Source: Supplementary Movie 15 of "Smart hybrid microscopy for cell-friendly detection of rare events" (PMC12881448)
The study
The authors build a microscope that watches living cells in phase contrast, which is gentle. A neural network scores each image for an event of interest and switches on fluorescence only when the score passes a threshold. They use it on mitochondrial division and organelle contacts.

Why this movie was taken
It is one of five example recordings (Movies 12–16) made with the network trained to find mitochondrial divisions and the constrictions before them. COS-7 cells (monkey kidney line) were stained with TMRE, a dye that reports mitochondrial membrane potential. Left: phase contrast (gray), with above-threshold event score overlaid in orange. Right: TMRE fluorescence (magenta); the panel is black and labelled "inactive" when fluorescence is off, so black there does not mean lost signal. The paper identifies the tubular organelles in phase contrast as mitochondria; round ones may be lysosomes or lipid droplets. One frame per second; printed clock 0 to 56 s. Scale bar 10 µm.

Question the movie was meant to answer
What do mitochondrial shape and membrane potential do around a site picked out by the network?

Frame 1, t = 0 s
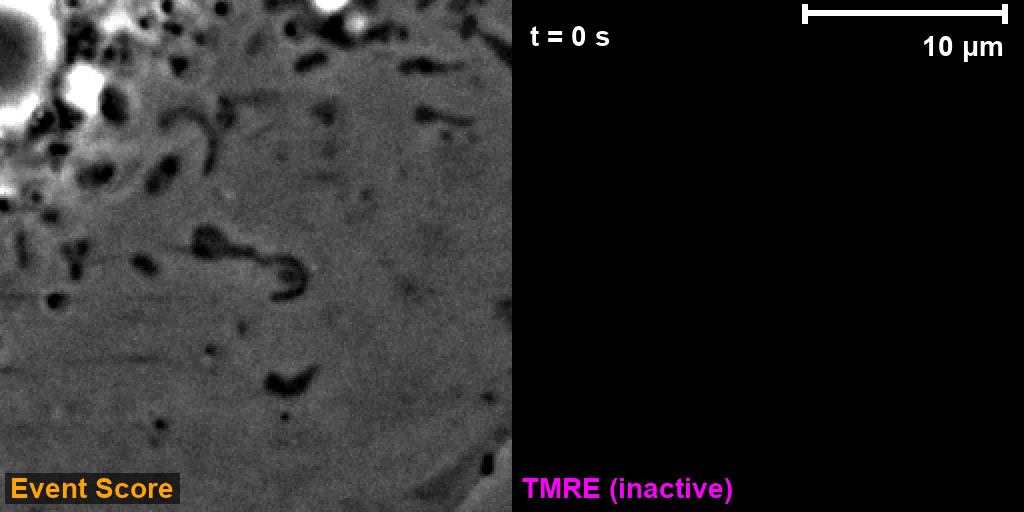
This is the thin, flat outer cytoplasm of a COS-7 cell, where mitochondria lie sparse enough to follow one by one. Their dense contents make them dark in phase contrast without any label. Mitochondria are pulled along microtubules and constantly fuse and divide. From other work, division usually begins where ER and actin narrow the tubule, after which Drp1 assembles around the outer membrane and constricts it further. Meanwhile the respiratory chain pumps protons out across the inner membrane, and the resulting voltage draws the cationic dye TMRE into the matrix. TMRE can therefore report whether two halves of a narrowing mitochondrion keep the same potential or diverge.

At the start, the most informative organelle is a mitochondrion about 5–6 µm long in mid-field: a swollen end on the side of the crowded, organelle-rich region joins through a thin neck to a curled, hook-shaped end. That neck is a plausible constriction, but a tubule stretched by motors, or two mitochondria touching, would look similar. A separate round body nests inside the hook's curve, and a faint, fine process runs from the swollen end toward the crowded region. Short rods and tadpole-shaped mitochondria lie around it; the small round bodies may be lysosomes or lipid droplets. No above-threshold score is displayed and fluorescence is off, so membrane potential is still unknown everywhere.

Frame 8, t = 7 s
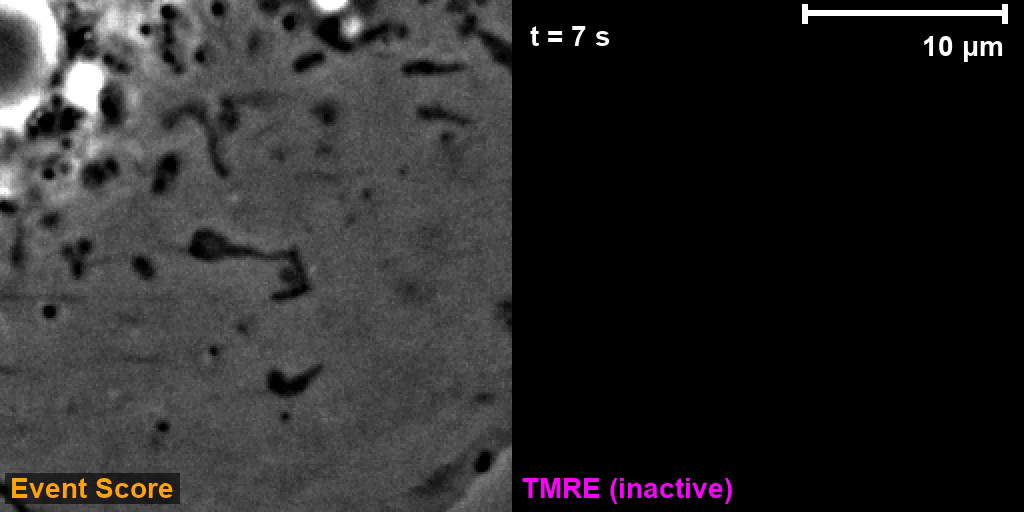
The mid-field mitochondrion is being reshaped by a local pull while staying in one piece. Its connecting neck, wavy at the start, has drawn out into a straight, thin strand. The smooth bend where the neck enters the hook has become a sharp corner, mostly in the last two seconds. The swollen end and the far side of the hook have barely moved apart, so the organelle as a whole is not being stretched end to end. More likely a motor, or an attachment to a microtubule or the ER, is tugging at the bend. Tension of this kind can thin a tubule without any Drp1, so the neck is not yet evidence of division, although in other work tension can favour scission.

Nearer the crowded region, the free tip of a curved mitochondrion swings outward, and a small round organelle travels about 0.5 µm. No above-threshold score is displayed and TMRE imaging stays off, so potential remains unknown.

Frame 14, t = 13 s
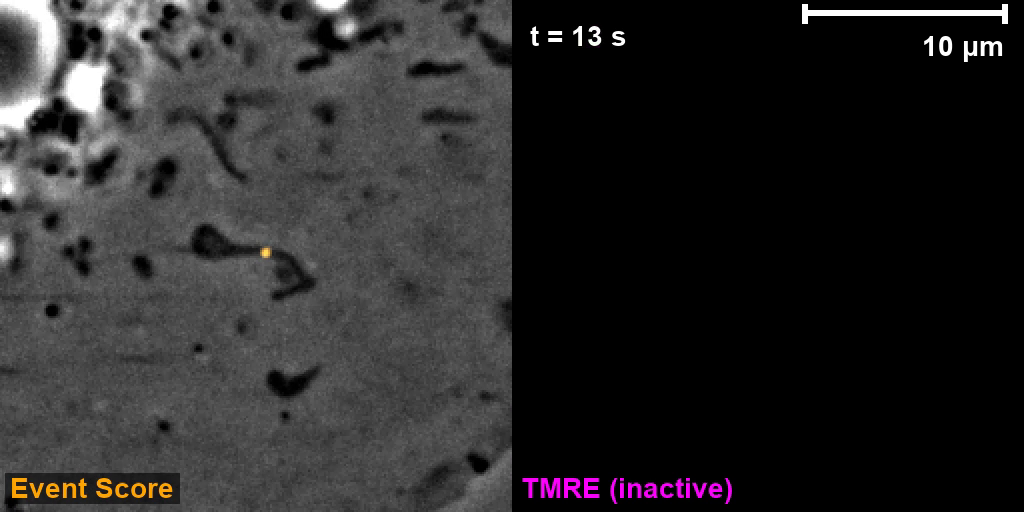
The tension on the mid-field mitochondrion shifts around the hook, and its neck now becomes a candidate division site. By about 9–10 s the sharp corner where the neck enters the hook has relaxed into a smooth arch, while the next bend along is drawn outward into a point. A motor or tether has probably let go at the first bend, with pull now acting on the second.

From 10 s onward the network scores the same spot, where the neck meets the hook, in every frame. The tubule on the swollen side looks darker and more even than before, so the narrowing may now be confined to a short segment. That fits a local constriction better than general stretching, but Drp1 is not labelled and the score marker hides the thinnest point, so scission cannot be judged. TMRE imaging is still off.

The curved mitochondrion nearer the crowded region keeps swinging its free tip outward, by about 1 µm, and straightens.

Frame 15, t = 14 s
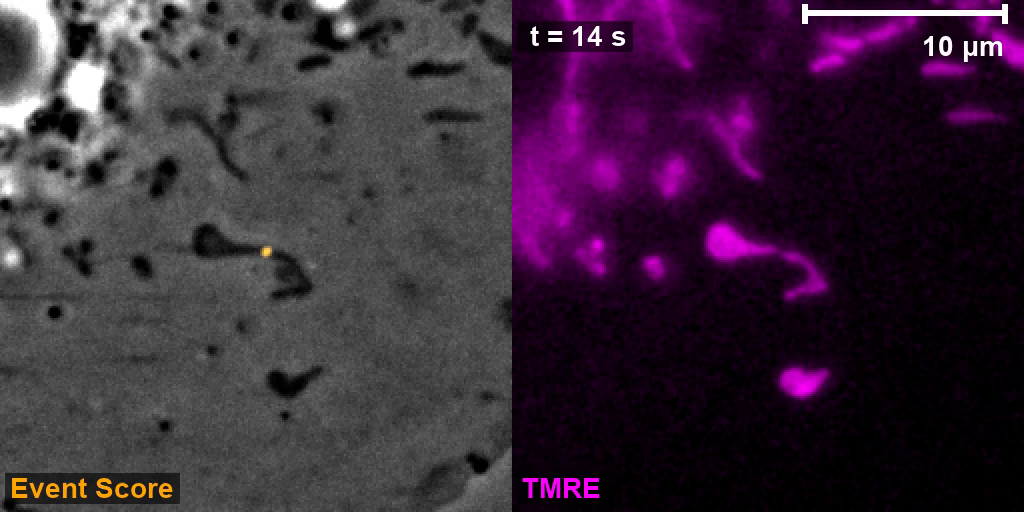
Both sides of the mid-field mitochondrion are energised, and its matrix narrows sharply at the scored spot. TMRE imaging has just switched on, so this is the first potential reading, not a sudden rise in voltage. Dye fills the swollen end, tapers along the neck, dips at the candidate site and resumes in the hook. Unlike the phase view, TMRE has no marker over the site, so it supports a local constriction. Whether a thin matrix bridge remains is below what this resolution can settle.

The hook is dimmer than the swollen end, but a thin tubule holds less dye in the light path, so this does not show a lower potential. Because both sides hold dye, their inner membranes are sealed at this moment; with no earlier reading, a brief loss and recovery during narrowing would have gone unseen.

Several compact bodies near the crowded region also hold TMRE, so they are probably short mitochondria. One of them lies against the curved mitochondrion there. Isolated round bodies farther out lack it, fitting lysosomes or lipid droplets, and the round body inside the hook shows no dye of its own.

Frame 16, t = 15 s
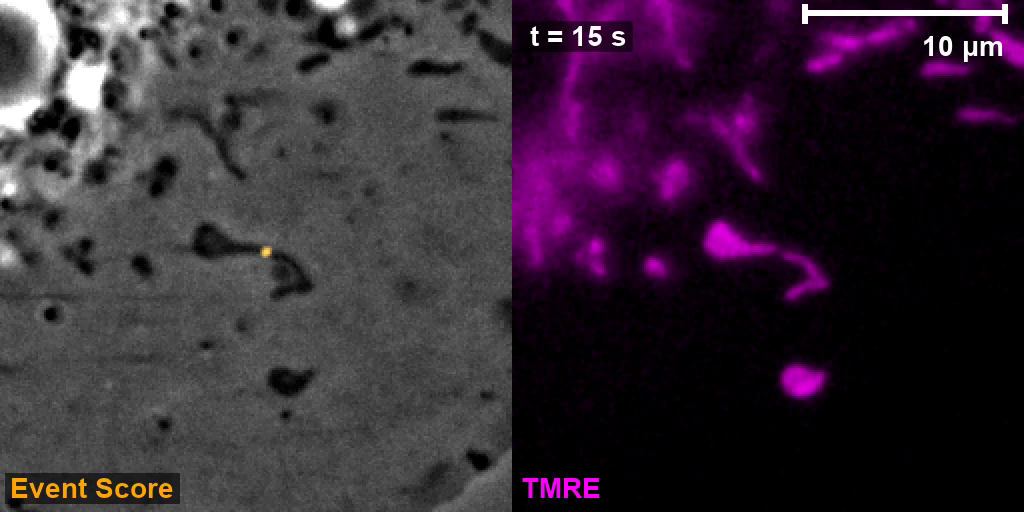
The candidate division site holds: the matrix dip between neck and hook stays in the same place for a second TMRE reading, so it is unlikely to be noise, and the spot is still scored. The two sides have not separated, and neither loses TMRE, so both inner membranes still hold their potential. Meanwhile the organelle keeps deforming. Its swollen end goes from rounded to more angular, and the arch of the hook flattens toward its outer corner, suggesting that pulling continues on both sides of the narrowing. One second is too short to tell a stable constriction from a completed cut.

Neighbouring mitochondria remodel without visible dye loss. The tadpole-shaped one below draws in its tail and rounds up, probably because a motor or tether let go. A rod on the far side of the field slides roughly 0.5–0.8 µm away from the crowded region, a speed that fits kinesin-driven transport along a microtubule.

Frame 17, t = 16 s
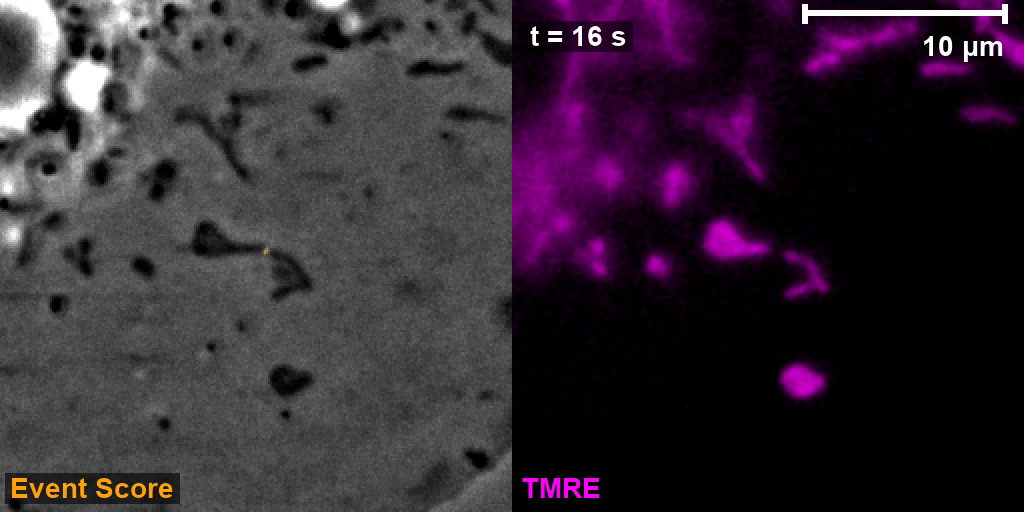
The mid-field mitochondrion has probably just divided at the scored site. The shallow TMRE dip between neck and hook becomes a dark gap roughly 0.7 µm wide within one second, so the matrix is no longer visibly continuous. The dye-filled neck tip draws back slightly toward the swollen end, as expected when a tubule under tension lets go. The score marker shrinks at the same place, which fits a network tuned to constrictions that precede division. In phase contrast the neck still reaches almost to the hook, so a very thin bridge, or outer membrane that has not yet parted, cannot be excluded.

Both parts keep their TMRE, so each inner membrane evidently stayed sealed or resealed without a detectable collapse of potential. The hook's outer corner is drawn into a small spur, so pulling there continues.

Nearer the crowded region, a round body without TMRE, probably a lysosome or lipid droplet, moves about 0.6 µm.

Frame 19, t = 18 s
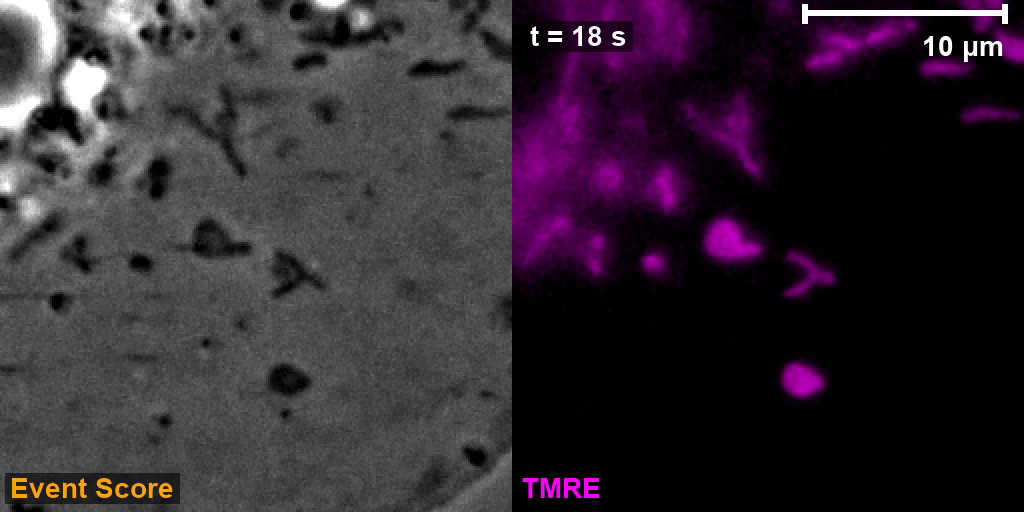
The mitochondrion has divided: both its phase-dense body and its TMRE-filled matrix are now interrupted, which largely removes the earlier doubt about a remaining bridge, although a membrane tether below resolution is still possible. By 17 s the neck no longer reaches the hook in phase contrast and the score has disappeared. By 18 s the gap is about 1.2 µm in both views. Most of the widening comes from the neck, which shortens into a thicker stub on the swollen daughter, as expected when a stretched tubule loses its far anchor and relaxes. The hook's cut end hardly moves.

The hook daughter is still being pulled elsewhere. The spur at its outer corner grows by about 0.5 µm, making it Y-shaped, probably through a motor or tether drawing out a tubule.

Both daughters keep their TMRE for two seconds after the gap opened, so neither shows a gross depolarisation; small, brief dips could be missed at one frame per second.

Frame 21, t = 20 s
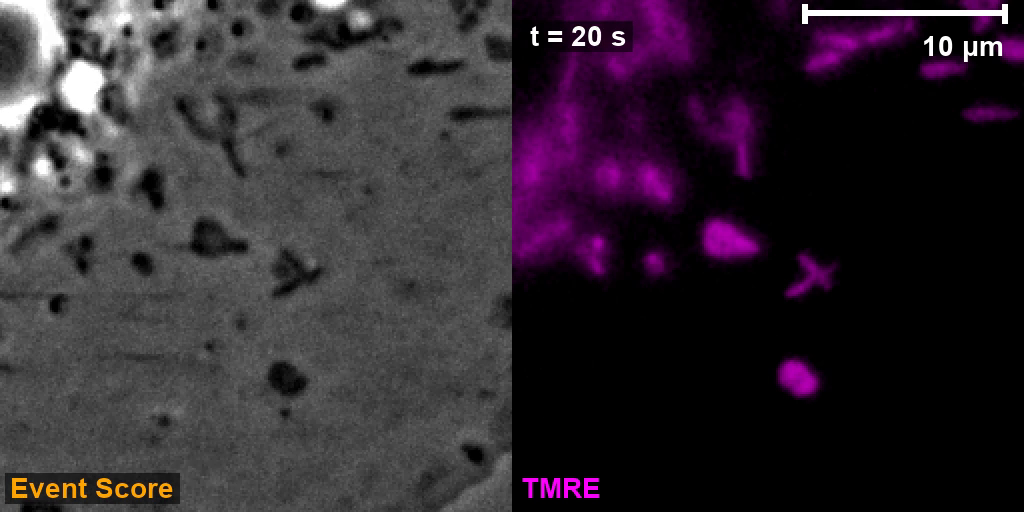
The separation now looks stable, because each daughter relaxes and reshapes on its own. The swollen daughter's stub broadens at its base in TMRE, turning the body into a teardrop, as expected if the former neck is being absorbed and its matrix redistributed. The hook daughter's cut arm also draws back in TMRE, widening the gap to roughly 2 µm, with no sign of a bridge or re-fusion.

The hook remains under outside pull. Its spur swings by more than 0.5 µm, then appears forked, making the daughter X-shaped in TMRE. Phase contrast shows mainly one spur, so the fork may be a new branch or a spur that moved during the exposure. A motor or moving tether could produce either.

Both daughters still hold TMRE four seconds after the gap opened, which further argues against lasting depolarisation. The rounded mitochondrion below becomes slightly two-lobed while staying energised; no score is shown there, so this is not evidence of division.

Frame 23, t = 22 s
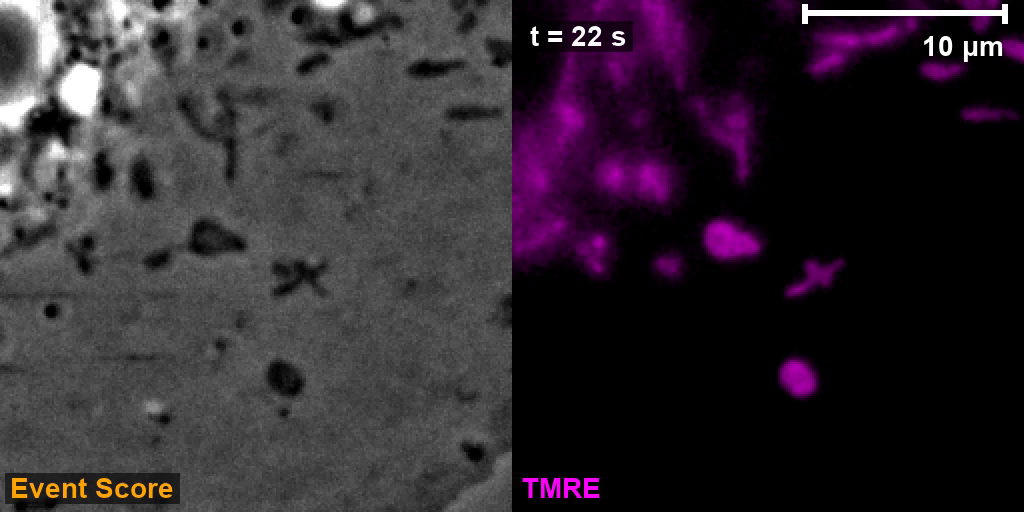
Six seconds after the gap opened, the daughters remain separate and energised. The swollen daughter's stub has merged further into its body, leaving a smooth teardrop in phase contrast, which supports the idea that the former neck is being absorbed.

The hook daughter is still being remodelled. Phase contrast now also shows two outer arms, so the fork is probably a real branch rather than blur. One outer arm lengthens by roughly 0.5 µm in TMRE, as a motor or tether might do, while the cut arm facing the old division site draws back to a short bump. The dark material that phase contrast still shows there is the round body without TMRE that has lain inside the hook since the start, so it is no sign of matrix leaving the arm.

Near the crowded region, an energised tubule pushes out by about 1 µm toward the inner end of the curved mitochondrion, stopping roughly 0.7 µm short of it; kinesin is the likeliest driver, though unlabelled.

A short TMRE-positive mitochondrion moves about 0.7 µm toward the swollen daughter and elongates, probably by motor transport. They remain apart, so fusion is not shown. The two-lobed mitochondrion below returns to an energised oval, so its indentation was transient.

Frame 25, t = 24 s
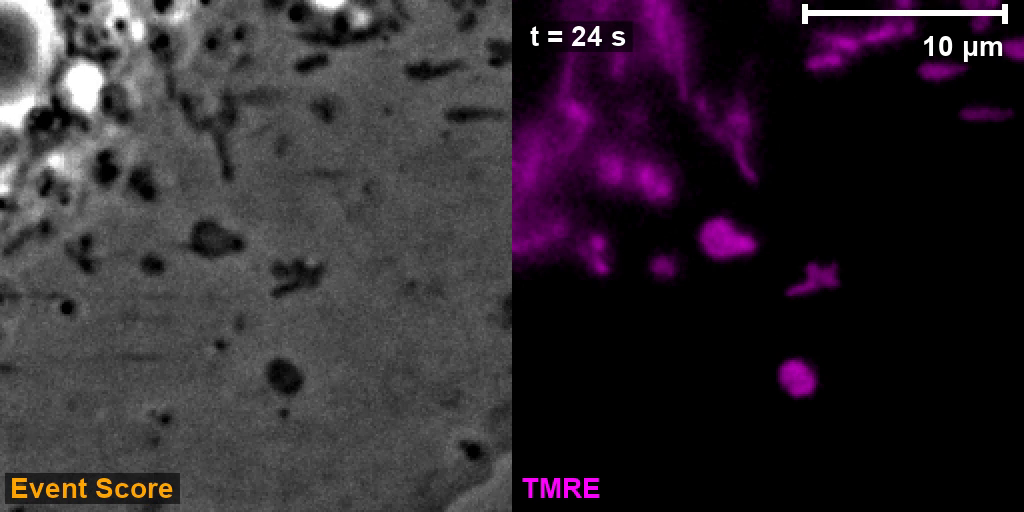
The division remains settled: eight seconds after the gap opened, the daughters stay apart and both retain TMRE, while the forces on the hook daughter appear to ease. Its outer arms, drawn out at 22 s, shorten into stubby lobes in both views, while the longer arm on its other side stays extended. A motor or tether has probably let go of the outer arms, allowing membrane tension to pull them back. Its TMRE intensity does not fall noticeably as it compacts, so there is no sign of depolarisation. The swollen daughter becomes rounder, with only a small nub where the neck was.

The short mitochondrion beside the swollen daughter rounds up and shifts slightly away, so its earlier approach did not lead to contact. Nearer the crowded region, the curved mitochondrion lies against its compact energised neighbour and so looks branched; whether the two are fused is not resolved. The tubule growing out of the crowded region has advanced to about 0.5 µm from its inner end, so two separate energised mitochondria are about to meet. A round body without TMRE moves about 0.8 µm outward, mostly in the last second; this burst fits motor-driven transport of a lysosome or lipid droplet.

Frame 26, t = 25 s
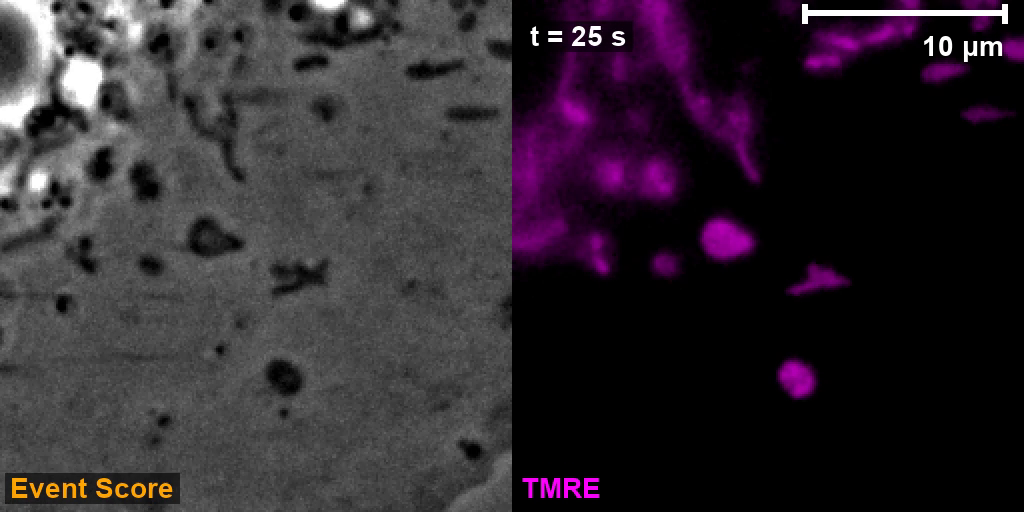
Two separate mitochondria now meet near the crowded region. The incoming tubule reaches the inner end of the branched-looking mitochondrion, and TMRE runs across the junction without a resolvable gap, while phase contrast still shows the tip about 0.5 µm away. TMRE is therefore probably captured slightly later. Continuous dye could mean fusion or merely two overlapping ends, because both are energised and no matrix exchange is tracked. The branched mitochondrion's outer tip also swings outward in phase now, after TMRE showed it tilted at 24 s, which fits the same timing offset.

The hook daughter is being pulled outward again, so the easing at 24 s was only a pause. In TMRE its stubby outer lobes give way to a single pointed arm reaching about 0.6 µm farther from the division site, while the arm on the other side stays extended. A motor or moving tether has probably caught that end. Phase contrast still shows two outer arms, much like the TMRE shape one second earlier.

The swollen daughter's nub blends into a smooth taper, consistent with further absorption of the former neck. Nine seconds after the gap opened, both daughters remain separate and hold TMRE, without visible depolarisation even as the hook is reshaped.

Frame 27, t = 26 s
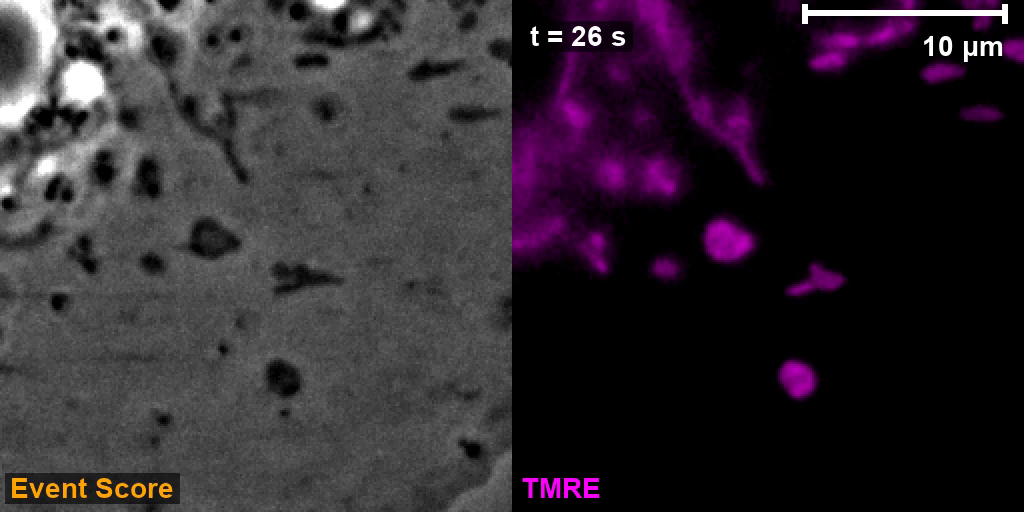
The contact near the crowded region is now plain in both views. The tubule that grew out since 22 s meets the branched mitochondrion's inner end and runs on into it as one smooth line, with an unbroken TMRE strand across the junction. In other cells, brief kiss-and-run fusions let two mitochondria exchange matrix contents without lasting change of shape (PMC9626967), so this could be one; side-by-side overlap would look the same here. At the other end, the branched mitochondrion's free tip advances about 0.2–0.3 µm, so the joined pair is probably under tension.

The hook daughter is still being tugged at its outer end, but the pull already seems to slacken. Phase contrast now shows the single pointed arm that TMRE showed at 25 s, while the newer TMRE image shows a shorter, blunter lobe. The repeat of this one-step offset supports TMRE being captured slightly later, and suggests an arm drawn out and partly released within about a second, as a slipping motor or tether might do.

The swollen daughter becomes more angular in phase contrast and keeps the faint, thin process toward the crowded region that it has had from the start, with no clear TMRE in it. Ten seconds after the gap opened, both daughters remain separate and energised.

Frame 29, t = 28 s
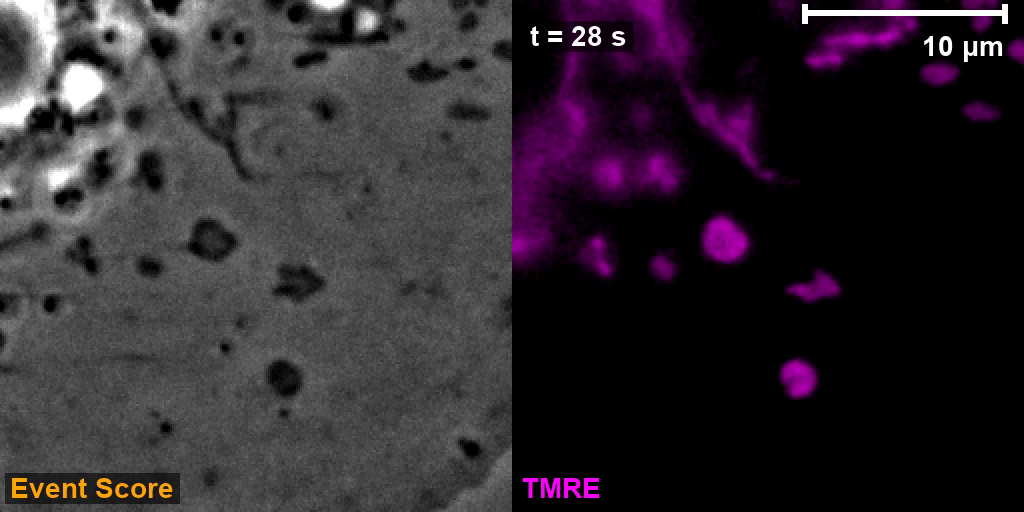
The hook daughter lets go of its outward pull and gathers itself in. In phase contrast its pointed arm retracts by about 1 µm, mostly within the first second, and by 28 s TMRE shows a compact body with a short side lobe; in phase contrast the round body nested beside it helps make an arrowhead outline. This supports the release suspected at 26 s, with membrane tension pulling the arm back once a motor or tether detaches. The swollen daughter also loses its last taper in TMRE and becomes nearly round, while its centre turns paler in phase contrast, as if it were flattening or swelling. Twelve seconds after the gap opened, both daughters stay separate and hold TMRE.

The branched mitochondrion and the tubule that reached it are now the ones under load. They stay joined as one continuous TMRE strand, while the free outer tip bends outward and a very thin strand with faint TMRE extends more than 1 µm beyond it. In other cells, kinesin pulling draws such fine tubules from mitochondria (PMC10998583); that is the likeliest cause here, though no motor is labelled. Two energised rods on the far side become shorter and plumper, probably through a similar loss of tension.

